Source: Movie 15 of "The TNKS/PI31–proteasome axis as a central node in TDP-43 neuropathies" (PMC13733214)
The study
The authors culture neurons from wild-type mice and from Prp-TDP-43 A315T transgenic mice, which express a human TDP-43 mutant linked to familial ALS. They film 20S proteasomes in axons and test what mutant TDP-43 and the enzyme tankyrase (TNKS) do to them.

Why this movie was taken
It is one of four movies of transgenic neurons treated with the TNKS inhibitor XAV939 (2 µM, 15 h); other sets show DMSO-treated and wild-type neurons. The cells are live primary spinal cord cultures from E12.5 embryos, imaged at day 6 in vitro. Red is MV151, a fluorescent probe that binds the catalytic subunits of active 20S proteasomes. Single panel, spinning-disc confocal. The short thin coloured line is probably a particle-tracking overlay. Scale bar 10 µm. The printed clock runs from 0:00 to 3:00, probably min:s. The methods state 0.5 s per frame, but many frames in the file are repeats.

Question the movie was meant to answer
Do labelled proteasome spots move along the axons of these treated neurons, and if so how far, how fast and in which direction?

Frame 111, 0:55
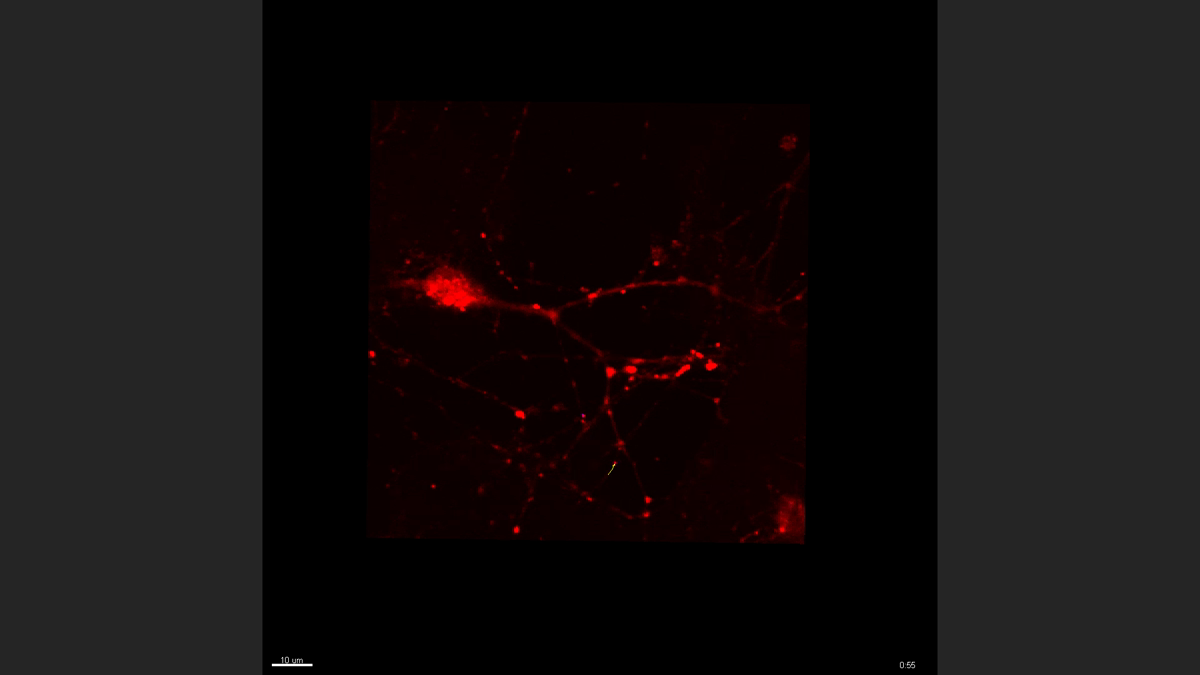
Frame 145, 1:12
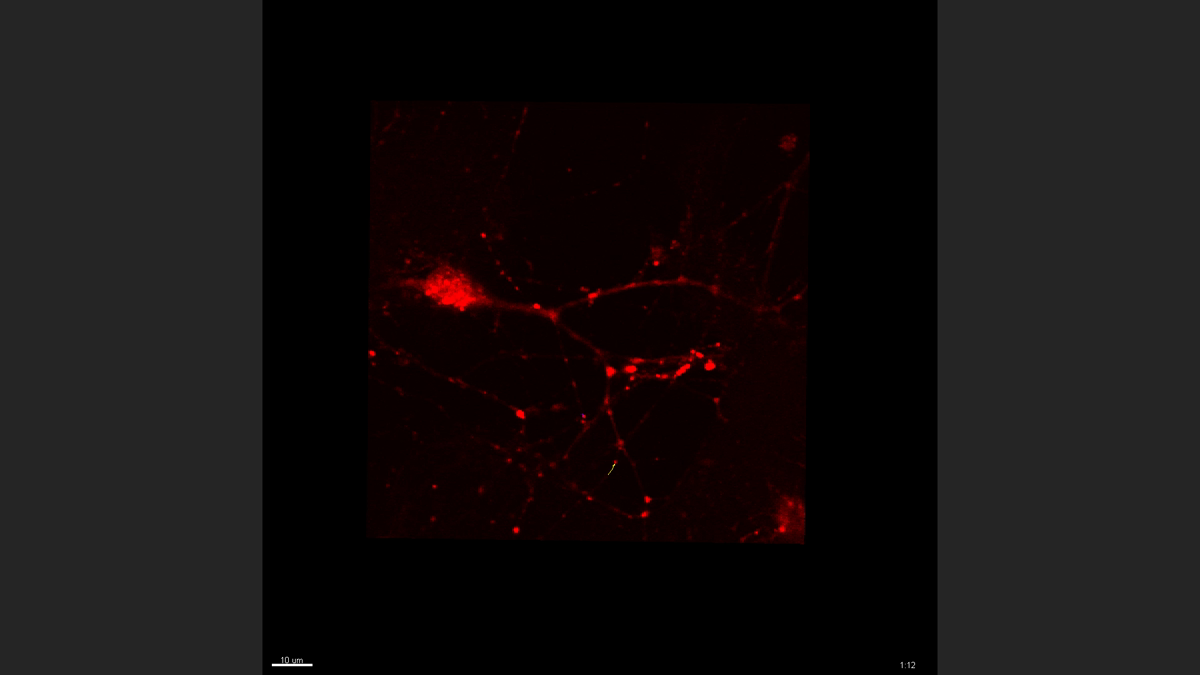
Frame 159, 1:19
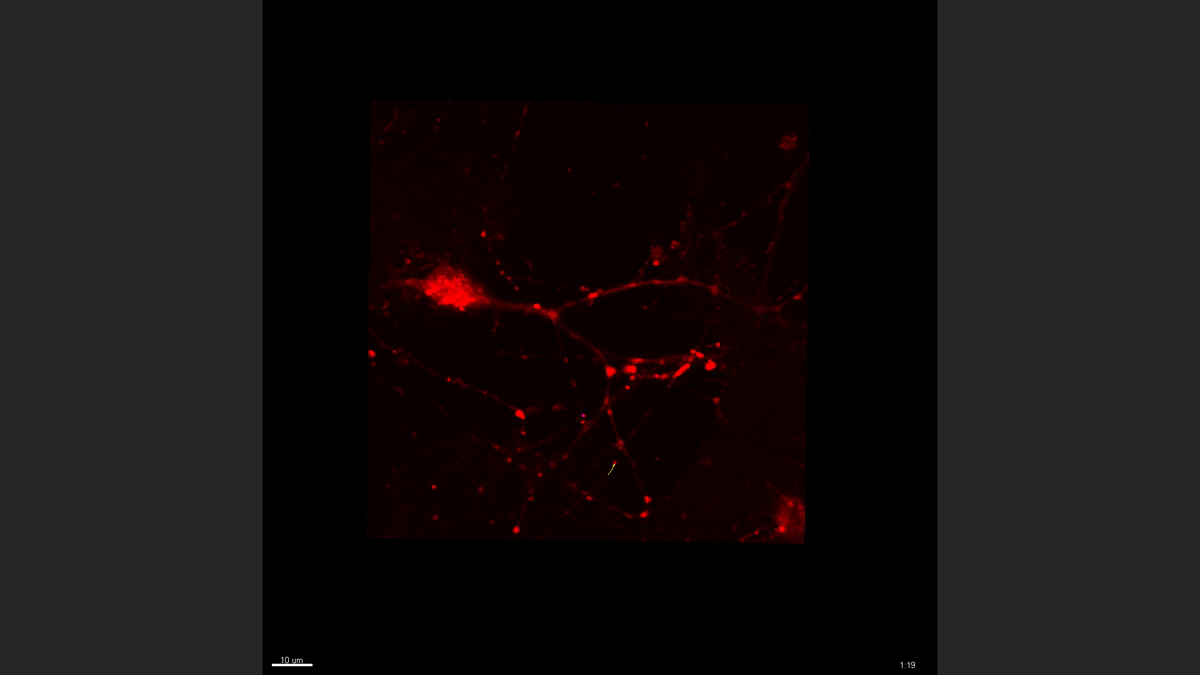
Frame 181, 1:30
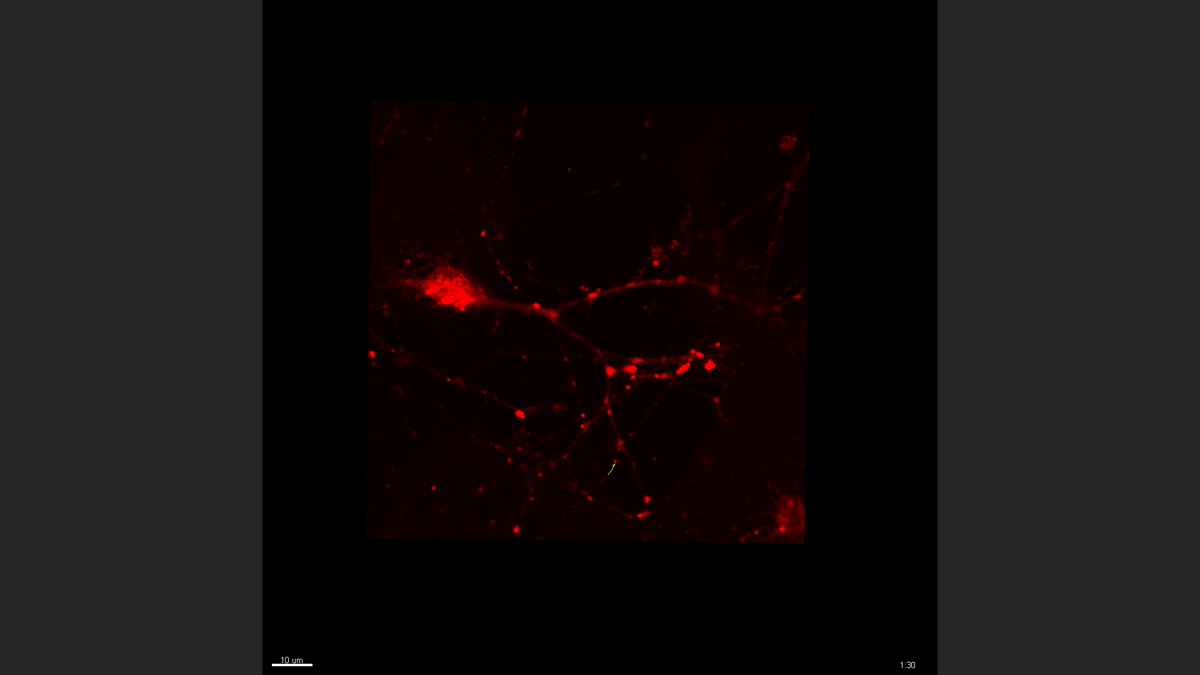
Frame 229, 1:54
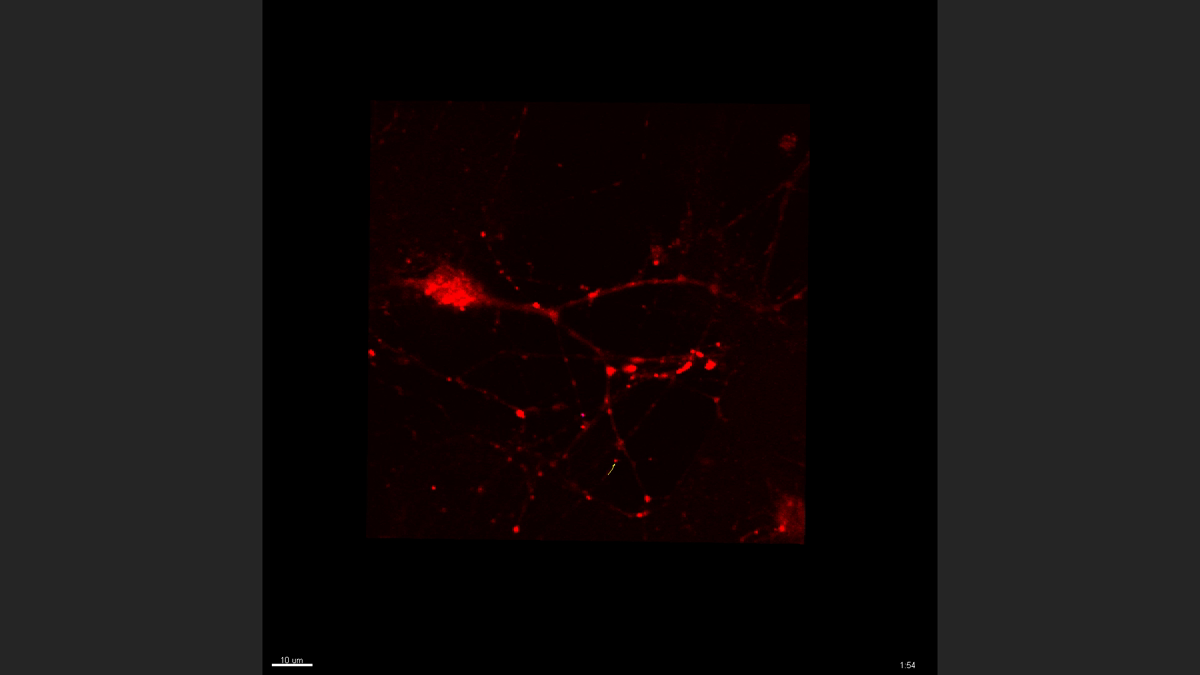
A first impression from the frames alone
A proteasome-rich bead seems to stretch and divide: part creeps away and part stays. Seen in frames: two compact beads sit at the turn at the start. From about 1:30 the lower one looks elongated along the neurite, and by about 2:30 three bodies can be told apart: the upper bead, a remnant near the original place, and a body that has crept away. The notes treated this as one larger punctum leaving a stationary neighbour; the third body suggests that the lower bead itself split. Established: motors can pull tubules or fragments from membrane compartments, and proteasome assemblies can also separate. Inference: this could be a slow motor-driven fission of a proteasome depot or of a probe-containing organelle. Two unresolved puncta coming apart would look the same.

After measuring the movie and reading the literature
One proteasome bead becomes two; true splitting unproven
In one treated neuron a bright proteasome-labelled bead at a neurite bend draws out and separates into a body that creeps about 6 µm away and a dimmer one that stays, but the movie cannot tell one bead dividing from two overlapping beads parting.

This is one event in one neuron, and the test needed to call it fission, a raw fast stack with a membrane marker, cannot be run here. The separation itself is real. In this XAV939-treated, mutant TDP-43 neuron, two compact proteasome-labelled beads lie where a thin neurite loop turns, with a dim stationary punctum farther left. The lower bead keeps its place for about 40 s and then lengthens. By 90 s it has two peaks: one body creeps left and a dimmer one stays. The mover covers 5.7 µm in about 130 s, mostly near 0.04 µm/s, with one step of about 0.16 µm/s. The file holds only 31 images at 6 s spacing. Drift is smooth and the upper bead keeps its brightness and shape, so drift, focus and repeated frames do not explain it.

Did one body divide? Summed signal rises 14% and would be roughly kept in either case, with pixels near the display limit. I asked whether the early bead can be built from its later parts. Held in place, they fit worse than one free Gaussian (rms 13.0±0.3 against 9.9±0.8 over six frames). Allowed a shift of 0.4-0.5 µm, half of it local drift, they fit equally well (10.0±1.1); noise is 5.6, so no model is complete. The remainder's brightest pixels exceed the early signal there, and an earlier fit put only 43% of it there at the start. These count for partition, as does a faint brief bridge that compression could leave.

Two things favour overlap. The mover later covers the dim punctum and looks like one bead with it. In movie 14, a bright bead creeps away from a dim spot that was visible beside it from the start. I put overlap at about 0.55 and partition at about 0.35.

In five other transgenic movies a detector that finds this case gave 15 candidates. All were inspected and none shows a clean division. Wild-type movies were not opened, so nothing can be said about genotype or drug.

The paper text read and all six supplement pages report transport, not division; its main figures could not be viewed. Fission between stationary and moving cargo is known for axonal mitochondria (PMC4705540), and fission followed by transport for neuronal lysosomes (PMC8302662). If real, this would be a new cargo for a known behaviour, perhaps simply a labelled organelle of a known type.

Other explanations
1. True partition of one probe-containing body (organelle fission, or a motor pulling a piece from a cluster), about 0.35. For: drawing out over about 40 s; remainder brighter at its final pixels than the same pixels early; remainder does not fit in place; brief excess signal between the bodies at 144-150 s (about 190 against about 75-80 early, gone by 156-168 s). Against: no single early body is demonstrated; the bridge is faint and compression could leave it; summed signal does not separate the models. The deciding test (raw 0.5 s stack with a membrane marker) cannot be run here. 
2. Mover shed a small amount onto a pre-existing spot: a mixture, about 0.05. 
3. Drift, focus or repeated frames, under 0.03: drift is smooth (about 2.5 px in y) and the upper bead keeps shape and brightness. 
4. Arrival of a third body, under 0.02: none enters in the kymograph. 
5. Neurite sliding, under 0.02: loop, dim punctum and upper bead stay in place.

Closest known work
PMC4705540 (opened by search terms): in fly larval motor axons, stationary and moving mitochondria regularly undergo fusion and fission; 27 of 35 events were between a stationary and a moving one. Nearest geometry: a moving part and a stationary part. Different: known organelle, labelled as such, many events, fly. 
PMC8302662 (opened by search terms): lysosome homo-fission in neurons, promoted by ER tubules and kinesin-1 activity, followed by movement into the axon. Different: identified lysosomes, soma and pre-axonal region. 
PMC6438883 (opened by search terms): review of MV151-type probes, said to show a distribution similar to tagged proteasomes; no puncta division in the passages returned. 
PMC6565635 (opened by search terms): axonal RNP granule motility; no granule fission in the passages returned. 
Left as new, only if the partition reading is right: the same behaviour for an MV151-labelled punctum. No such report was found in nine searches of open titles and abstracts.

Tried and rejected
Signal conservation as proof of fission: rejected, because overlap predicts the same sum and bright pixels are near the display limit. 
A fit with a Gaussian mover gave only 43% of the remainder pre-existing (rms 6.8, eight free parameters), against my preferred reading. With the real late mover, 43% fits worse than full brightness with a free shift (12.0 against 9.3 in the mean image; 12.6±0.4 against 10.0±1.1 per frame). The 43% model equals the full model held in place (13.0). The fits disagree and decide nothing. 
The 0.15 px global x drift underestimates the local drift; the upper bead was used. 
A check returned nothing and was repeated as checks. Left/right masses at single times in a check depend on the valley position and were not used. 
The bridge was checked in raw frames: weak, perhaps compression residue. 
Correction to my first version: I had left eight detector hits uninspected and had called none of the inspected ones relevant; the movie 14 site is a look-alike of two visible bodies parting. Three supplement pages were also unopened then.

